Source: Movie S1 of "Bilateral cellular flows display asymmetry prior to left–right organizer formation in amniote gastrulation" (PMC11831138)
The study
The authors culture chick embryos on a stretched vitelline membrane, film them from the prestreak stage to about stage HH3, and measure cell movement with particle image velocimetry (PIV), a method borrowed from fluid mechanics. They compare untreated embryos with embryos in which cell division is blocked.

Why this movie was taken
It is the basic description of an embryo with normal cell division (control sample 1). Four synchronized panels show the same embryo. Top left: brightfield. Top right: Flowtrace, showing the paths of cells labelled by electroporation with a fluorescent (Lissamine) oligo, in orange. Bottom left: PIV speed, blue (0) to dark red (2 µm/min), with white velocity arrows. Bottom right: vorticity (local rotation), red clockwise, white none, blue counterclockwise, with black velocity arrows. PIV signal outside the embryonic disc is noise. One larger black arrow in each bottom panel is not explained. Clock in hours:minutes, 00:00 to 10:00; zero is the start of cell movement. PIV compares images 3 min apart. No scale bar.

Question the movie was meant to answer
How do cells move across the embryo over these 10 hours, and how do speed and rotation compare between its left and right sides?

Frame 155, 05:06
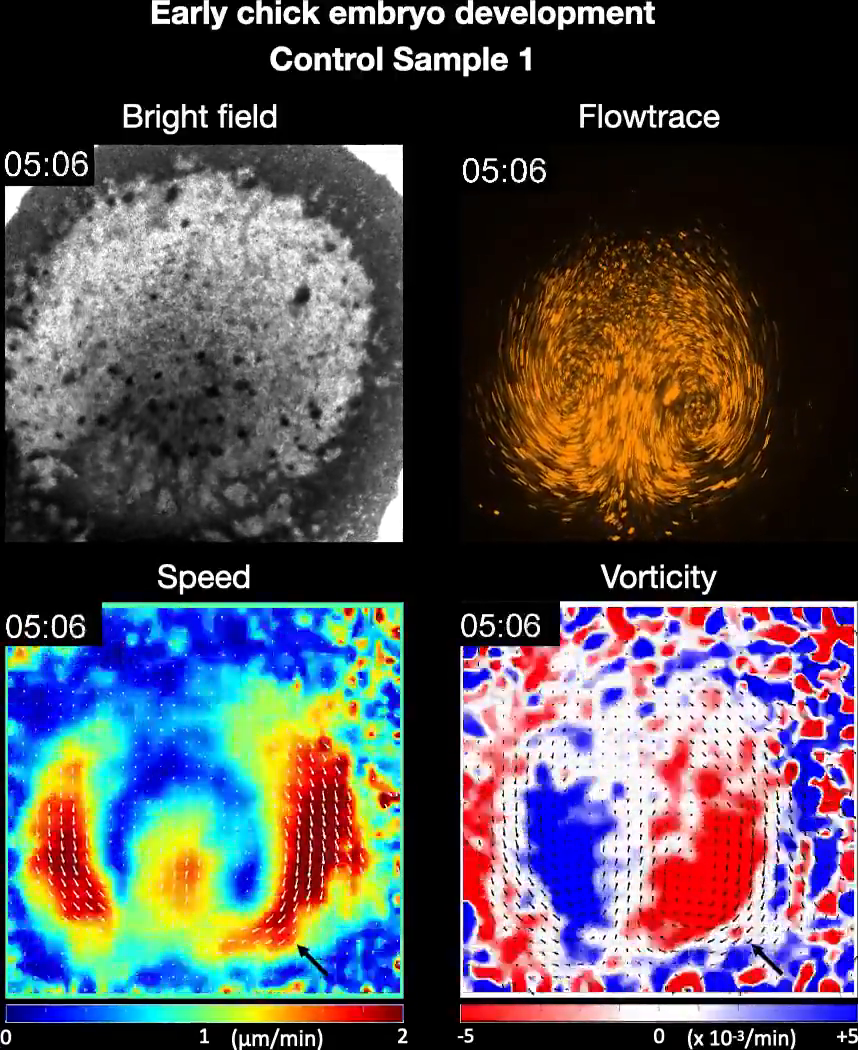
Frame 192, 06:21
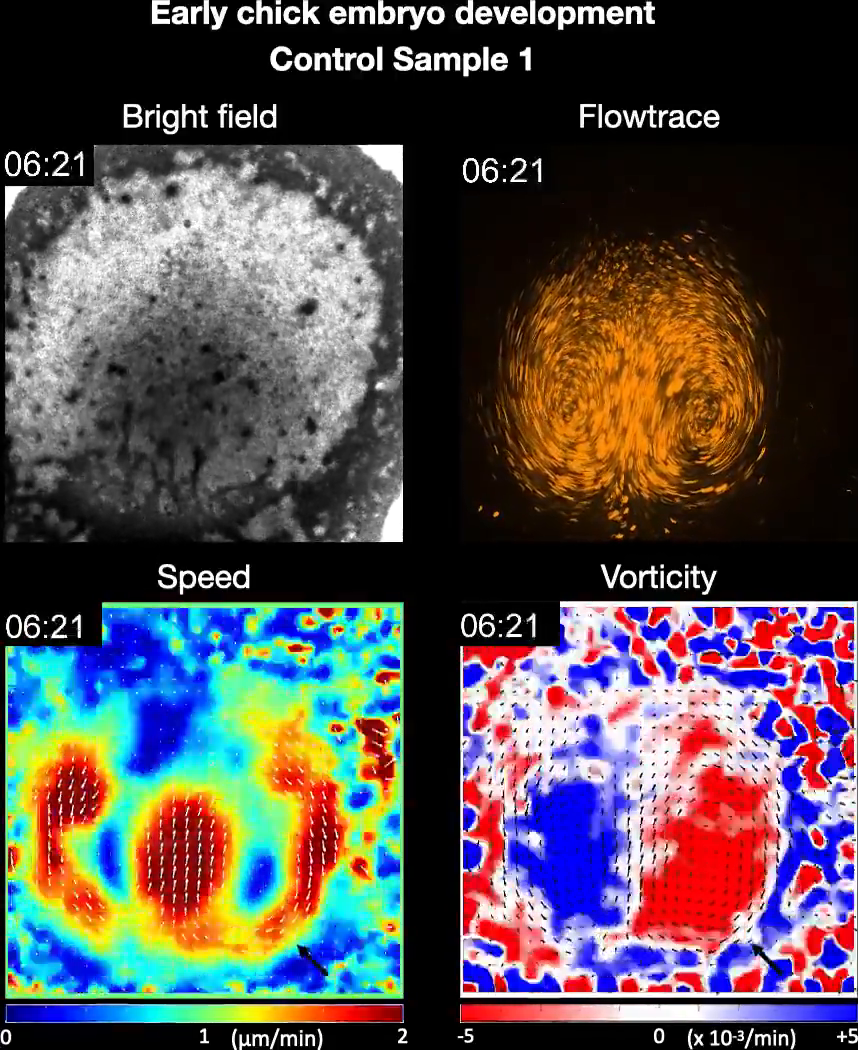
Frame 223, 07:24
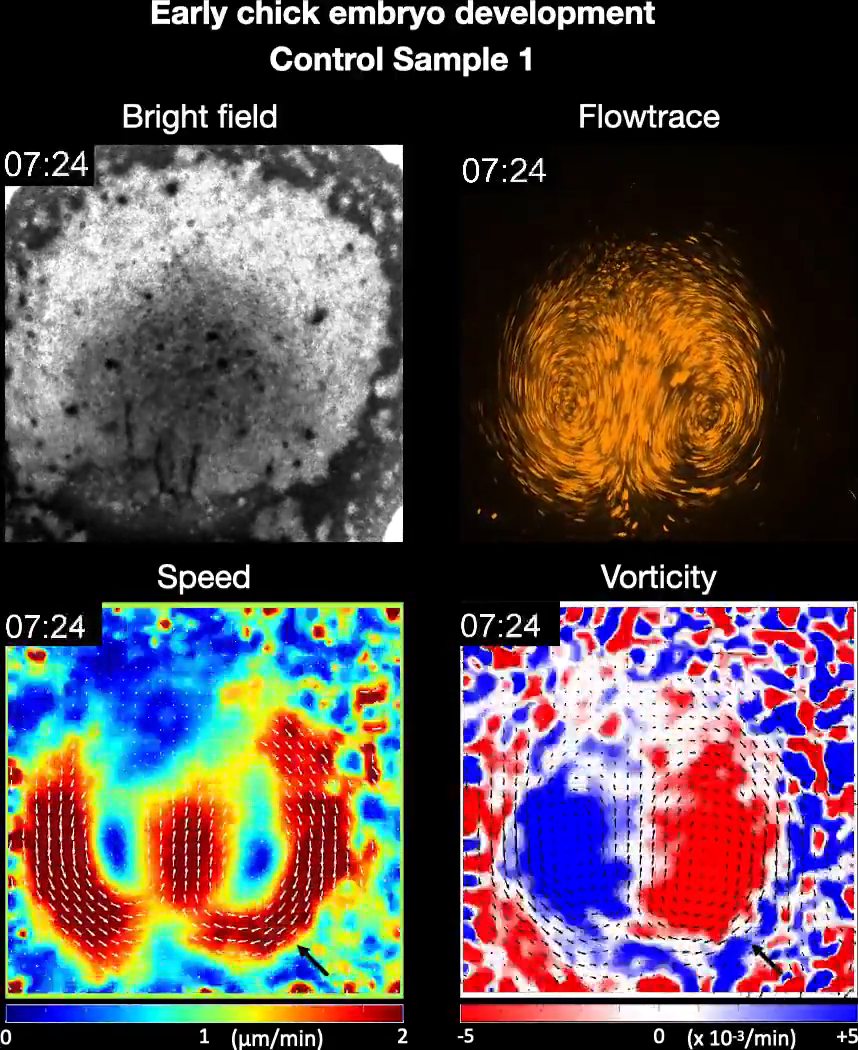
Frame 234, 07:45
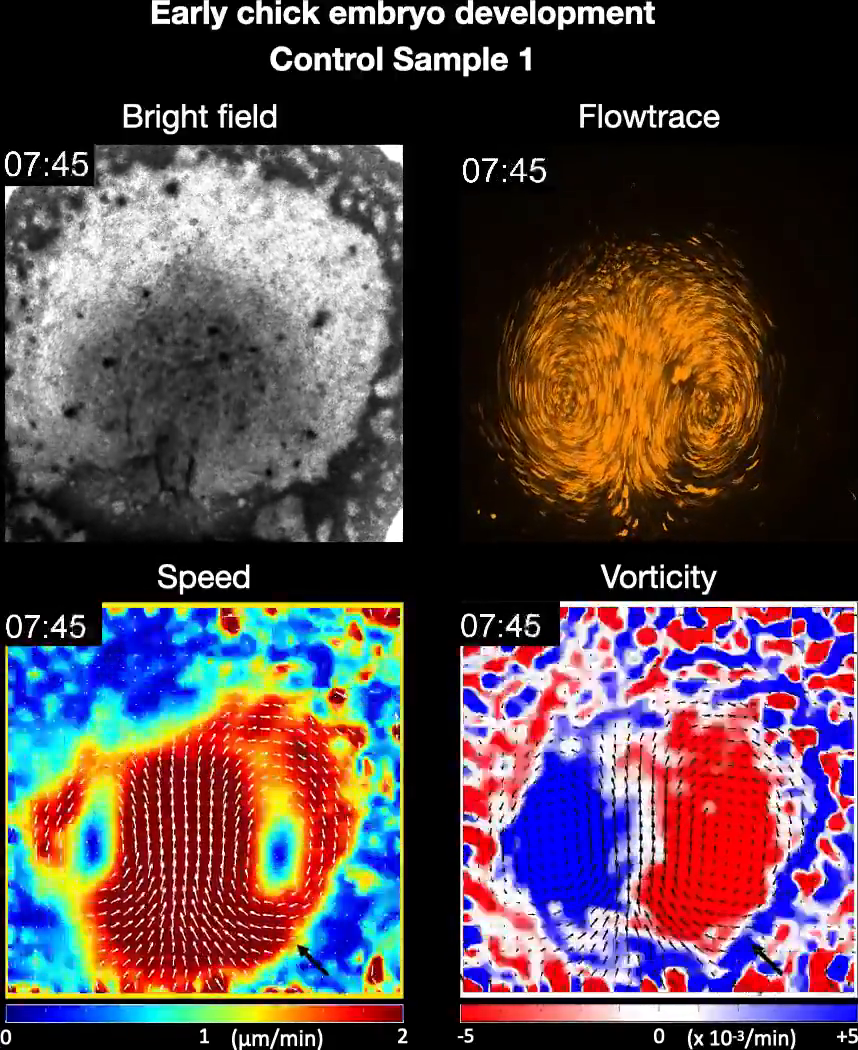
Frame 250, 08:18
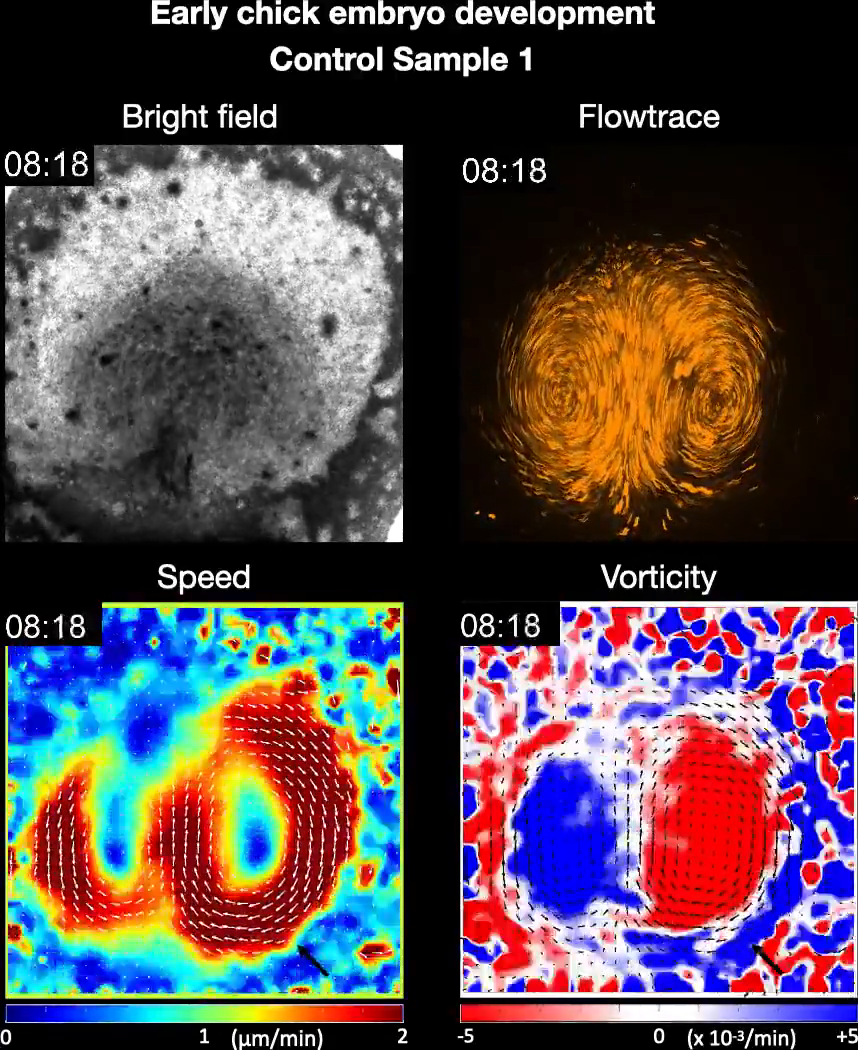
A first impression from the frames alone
Recurrent arrow-side bias in the extent of the polonaise flow, developing before a distinct streak. Seen: from about 04:15 the clockwise domain is usually the broader and more solid one. From 08:15 the arrow-side stream repeatedly bends around the anterior side into a nearly closed ring (08:18, 08:33, 09:06, 09:33), whereas the opposite flank stays a short crescent. Peak speeds often match or saturate, so the bias lies mainly in how far each stream reaches. Much of it precedes the midline rod. Established: chick left-right asymmetry is usually discussed at the later node, where leftward cell movements occur. Inference: a tissue-scale asymmetry may already exist during streak formation, from unequal contraction, division-dependent fluidity or anterior resistance. If this is a dorsal view with anterior up, the dominant side would be the embryo's right, but the view is not stated.

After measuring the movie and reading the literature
Right-hand cell whorl outgrows left, already reported
As the chick's primitive streak forms, the right-hand of two mirror-image cell whorls reaches farther forward than the left from about eight hours, which is the headline result of the paper this movie comes from.

During streak formation the chick epiblast circulates as two mirror-image whorls. The reader noticed that the clockwise whorl, on the screen right, becomes broader and that its stream curls around the front of the embryo while the left stays a crescent. In this embryo that is real from about 8 h. The clockwise domain is larger in 43 of 43 distinct frames, and by 9.5 h the front of the left whorl moves at 0.93 um/min against 1.92 on the right.

The earlier bias the reader described is weak. A separate flow measurement on the brightfield panel, which has no colour ceiling, shows the right holding 0.49-0.56 of the fast tissue until 7 h once the disc is centred on the streak axis, then 0.62, 0.68 and 0.71. Off-centre discs exaggerate it. The share of flow that breaks mirror symmetry rises from 5% at 2-5 h to 17-21% at 8-10 h. Subtracting the larger estimate of late drift leaves 0.59-0.61 after 8 h and nothing at 6-8 h. Peak speeds on the two sides stay equal, and the left stream retracts after 7.5 h. The difference is thus in how far each stream reaches, as the reader said.

I tested whether the whole disc simply swirls clockwise. An off-centre fit suggested so, but on the streak axis rotation explains none of the late asymmetry, and a uniformly stronger right side only 5-14%.

Movie S2, with division blocked, is biased to the same side, most strongly early. That argues against unequal division as the source. Unequal contraction and anterior resistance remain untested.

None of this is new. It is the title result of the source paper, shown for this embryo in Figs 1, 2, 3 and 6, averaged over four controls in Fig. 4 and S10, and tabulated as right-dominant at the end in 4 of 4 control and 4 of 4 treated embryos. Two later reviews cite it. Fig. 1 labels screen right as the embryo's right, though I found no statement of dorsal or ventral view.

Cautions: three of four controls begin left-dominant in Table 1; control 2 keeps a larger left area at the low speed threshold to the end; the late speed effect is not significant at that threshold; and with four embryos P=0.03 is about the smallest an unpaired rank test can give. Mirrored mounting was not tested.

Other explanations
1. Off-centre field or wrong midline. Explains most of the apparent speed bias before 7 h: 0.64-0.70 falls to 0.49-0.56 on re-centring. Not the bias after 8 h. About 10% as a full explanation.
2. Drift. Rim patches move late, mostly rightward, top and bottom alike, so not dish rotation. Subtraction shrinks the late bias to about 0.60. It raises the antisymmetric energy at 6-8 h, mostly as a uniform translation, so it may be an over-correction (inference). The authors report no systematic drift of vortex centres. About 10%.
3. Colour saturation. Hides flank differences, but the anterior difference is unsaturated on the left and brightfield PIV agrees. About 3%.
4. Net clockwise swirl over a symmetric double whorl. A first fit on an off-centre disc suggested it (0.16 to 0.49e-3 rad/min). On a disc centred on the streak axis the fitted rotation is slightly counterclockwise (-0.02 to -0.22e-3) and explains none of the asymmetry at 8-10 h (R2 0.00). Tested and came out against: about 5%.
5. Simply a stronger right motor. A uniform right gain explains only 5-14% of the asymmetry at 8-10 h, so the difference is mainly one of shape and reach.

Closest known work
PMC11831138 (source, opened): same embryo, same finding. Nothing is left as new; only the reader's earlier onset (about 04:15) differs, and my centred measurement does not support it for speed.
PMC12504268 (opened by search terms): review citing it as left-right asymmetry of global movements of untested significance.
PMC12975908 (opened by search terms): review repeating right dominance at about 6 h, with chirality, early molecular asymmetry or tissue context as open causes.
PMC11087055 (opened by search terms): same group's earlier polonaise and aphidicolin study; the passages returned report no side bias in controls.
PMC2868022, PMC7511600, PMC10699781 seen in search only.

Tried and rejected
Net-swirl reading: proposed from a check, rejected by a check as a centring effect. PIV on the Flowtrace panel gave patchy vectors (trail images) and was dropped. First decoding script returned nothing and was rewritten; panel titles in a check are mislabelled (each is a 2 h window). Threshold-1 domain shares jump when domains merge with noise and were ignored; Movie S2 whorl pairing at 7.5, 8.5 and 9.5 h picked an edge patch, so its midline values there were discarded. Mirror test at frame 150 was uninformative, too few vectors.

